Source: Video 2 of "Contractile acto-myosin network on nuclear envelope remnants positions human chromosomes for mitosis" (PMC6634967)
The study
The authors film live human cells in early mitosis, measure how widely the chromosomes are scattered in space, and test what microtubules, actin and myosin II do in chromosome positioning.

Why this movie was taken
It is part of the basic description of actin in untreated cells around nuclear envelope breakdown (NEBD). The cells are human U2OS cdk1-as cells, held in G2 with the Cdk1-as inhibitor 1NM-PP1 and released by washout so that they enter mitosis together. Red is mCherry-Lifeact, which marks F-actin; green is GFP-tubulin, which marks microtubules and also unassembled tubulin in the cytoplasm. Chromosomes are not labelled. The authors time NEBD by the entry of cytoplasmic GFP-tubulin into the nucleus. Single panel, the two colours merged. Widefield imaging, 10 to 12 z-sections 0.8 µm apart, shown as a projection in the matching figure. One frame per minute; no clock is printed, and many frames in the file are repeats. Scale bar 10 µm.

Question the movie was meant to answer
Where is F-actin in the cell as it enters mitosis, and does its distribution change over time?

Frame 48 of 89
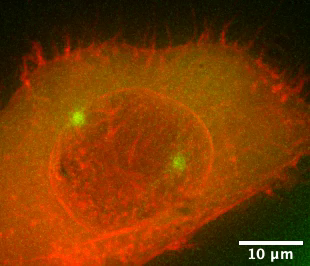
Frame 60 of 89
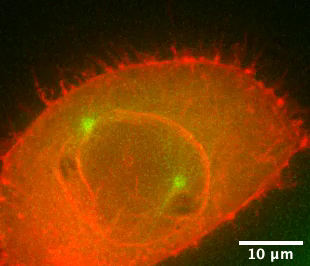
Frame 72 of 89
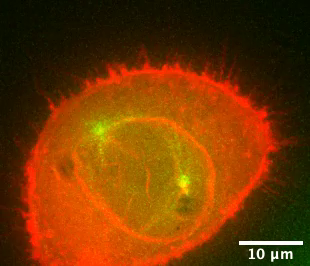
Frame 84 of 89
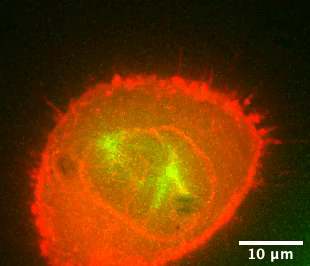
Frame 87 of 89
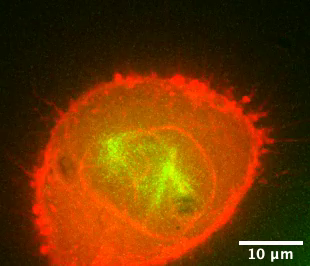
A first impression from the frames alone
Perinuclear F-actin contracts on one side: an inner layer peels off one flank while the opposite flank stays put. Seen: around NEBD a faint inner Lifeact line becomes a strong arc about 3 µm inside the old outline on the flank by the bordering aster (57-62). The outer line then largely disappears (64-69). The opposite flank keeps almost the same place in the field, so most of the fall in enclosed area comes from one side. Established: perinuclear actin is reported to contract through myosin II after NEBD in human cells. Inference: the network may be anchored on one side, or may detach from envelope or ER remnants where the envelope first fails. Contraction would then sweep contents toward the anchored side rather than squeeze evenly. A fold, overlapping heights in the projection, or drift of the whole cell could give a similar picture.

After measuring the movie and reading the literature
Brief second actin line beside dividing nucleus
In one human cell entering mitosis, a second line of actin appeared for about three minutes inside one edge of the nuclear actin shell and then broke up or merged; which line became the final edge is not settled automatically, though enlarged images favour the outer one, and the one-sided look is partly the whole cell shifting as it rounds up.

This concerns one cell and one event. The paper shows that an actin shell on the nucleus shrinks after the envelope breaks. The first reader thought an inner layer peeled off one flank, the outer layer vanished, and the other flank stayed put, perhaps anchored.

First, what I could not establish. Without z-sections or an envelope marker, fold, overlapping heights, detachment and anchoring cannot be separated. One automatic test also went against me: following unguided peaks, only 5 of 24 completed outer tracks ended on the final rim, against 35 of 35 inner tracks. The lines merge on the lower flank and the tracker can hop between them, so this does not decide the matter, but I lower my confidence.

What is seen is a real second line. It appears about 2 min before the authors' time zero, 3.5 µm inside the first. At frames 57, 60 and 63 a strong second peak is present at 7/7, 6/7 and 5/7 left angles and 0/20 control angles. Similar scores at frames 48 and 81 come when dots or other lines are present.

Its fate is where I differ from the first reader. In enlarged images the inner arc is interrupted at frame 66, leaving an upper stub by the aster, while the outer line appears to run on into the final rim. The arc's excess at 170-185° drops from 43.9 to 5.7. The final rim lies outside the arc's former place at 43 of 60 angles. Guided tracing of the outer line is continuous, although it dims before recovering. I put survival of the outer line at 0.65 and replacement by the inner one at 0.2.

The asymmetry depends on the reference. In the field the left flank moves in 5.0 µm and the right rim out 0.95 µm. The aster midpoint also shifts about 2 µm, leaving roughly 3.5 against 0.9 µm, and the cell's left edge retracts more than its right. Video 3, one further cell, also has a one-sided sweep, with rim and cell edge moving 21 and 18 px late on; no clear double line is visible there, though the score gives partial hits.

The arc's upper end carries extra tubulin, and another control cell in the paper has an aster seated in a rim indentation. That favours a fold. Lost surface dots favour a height change. Both remain inference.

The nearest later paper finds inward motion in polar and non-polar directions from the DNA centre (PMC13258745). What is left as new is a small, unremarked, transient line, visible in Figure 2A.

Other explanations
A. An inner layer detaches and becomes the contracted network (first reader). For: double line with narrowing gap; outer line dims; all 35 completed inner links end on the final rim. Against: inner arc interrupted at frame 66; final rim outside its position at 43 of 60 angles, requiring it to move back out. About 0.2 (raised).
B. Network anchored on the right. For: about 3.5 against 0.9 µm after midpoint correction. Against: the right rim moves outward in the field, asters are not a neutral reference, rim and cell edge move together late in Video 3. About 0.15; not tested.
C. Pure drift. For: about 2 µm midpoint shift. Against: residual asymmetry; drift does not make a second line. About 0.1 as the whole story.
D. Camera dust. For: a fixed dark spot near (65,168). Against: lines extend well beyond it and are measured at 145-160°. Below 0.03.
E. Frame blending. Against: repeats within a time point differ by 0-0.15, time points by 4.7-10.6. Below 0.02.

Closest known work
PMC13258745 (opened, passages) is nearest apart from the source: the perinuclear actomyosin network and DNA edge move inward in selected polar and non-polar directions, measured from the DNA centre. Left as new: only a transient second actin line on one flank in one cell, and the field-frame asymmetry.
PMC6634967 (source, opened): same cell and contraction; no angle-by-angle account found.
PMC7262599 (opened, passages): prophase perinuclear actin touches centrosomal microtubules; one centrosome moves more. Differs: centrosome positioning before NEBD.
PMC7028370 (abstract only): starfish oocyte actin shell ruptures the envelope; contrasts it with microtubule-driven tearing in mammalian fibroblasts.
Beaudouin et al. 2002 was seen only in a reference list, not read.

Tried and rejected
Unguided linking as proof that the outer line survives: came out against it (5 of 24 completed tracks), though greedy linking is unreliable where lines merge. Second-peak score: flags dots at frame 48 and other lines at frame 81, and gives partial hits in Video 3. Tubulin level between the lines: not decisive. Microtubules along the whole arc: only at the upper end. Averaging 165-178°: failed at frame 66. Full-cell registration: impossible, cell partly outside the field. Literature searches for asymmetric contraction or a double layer: no match.

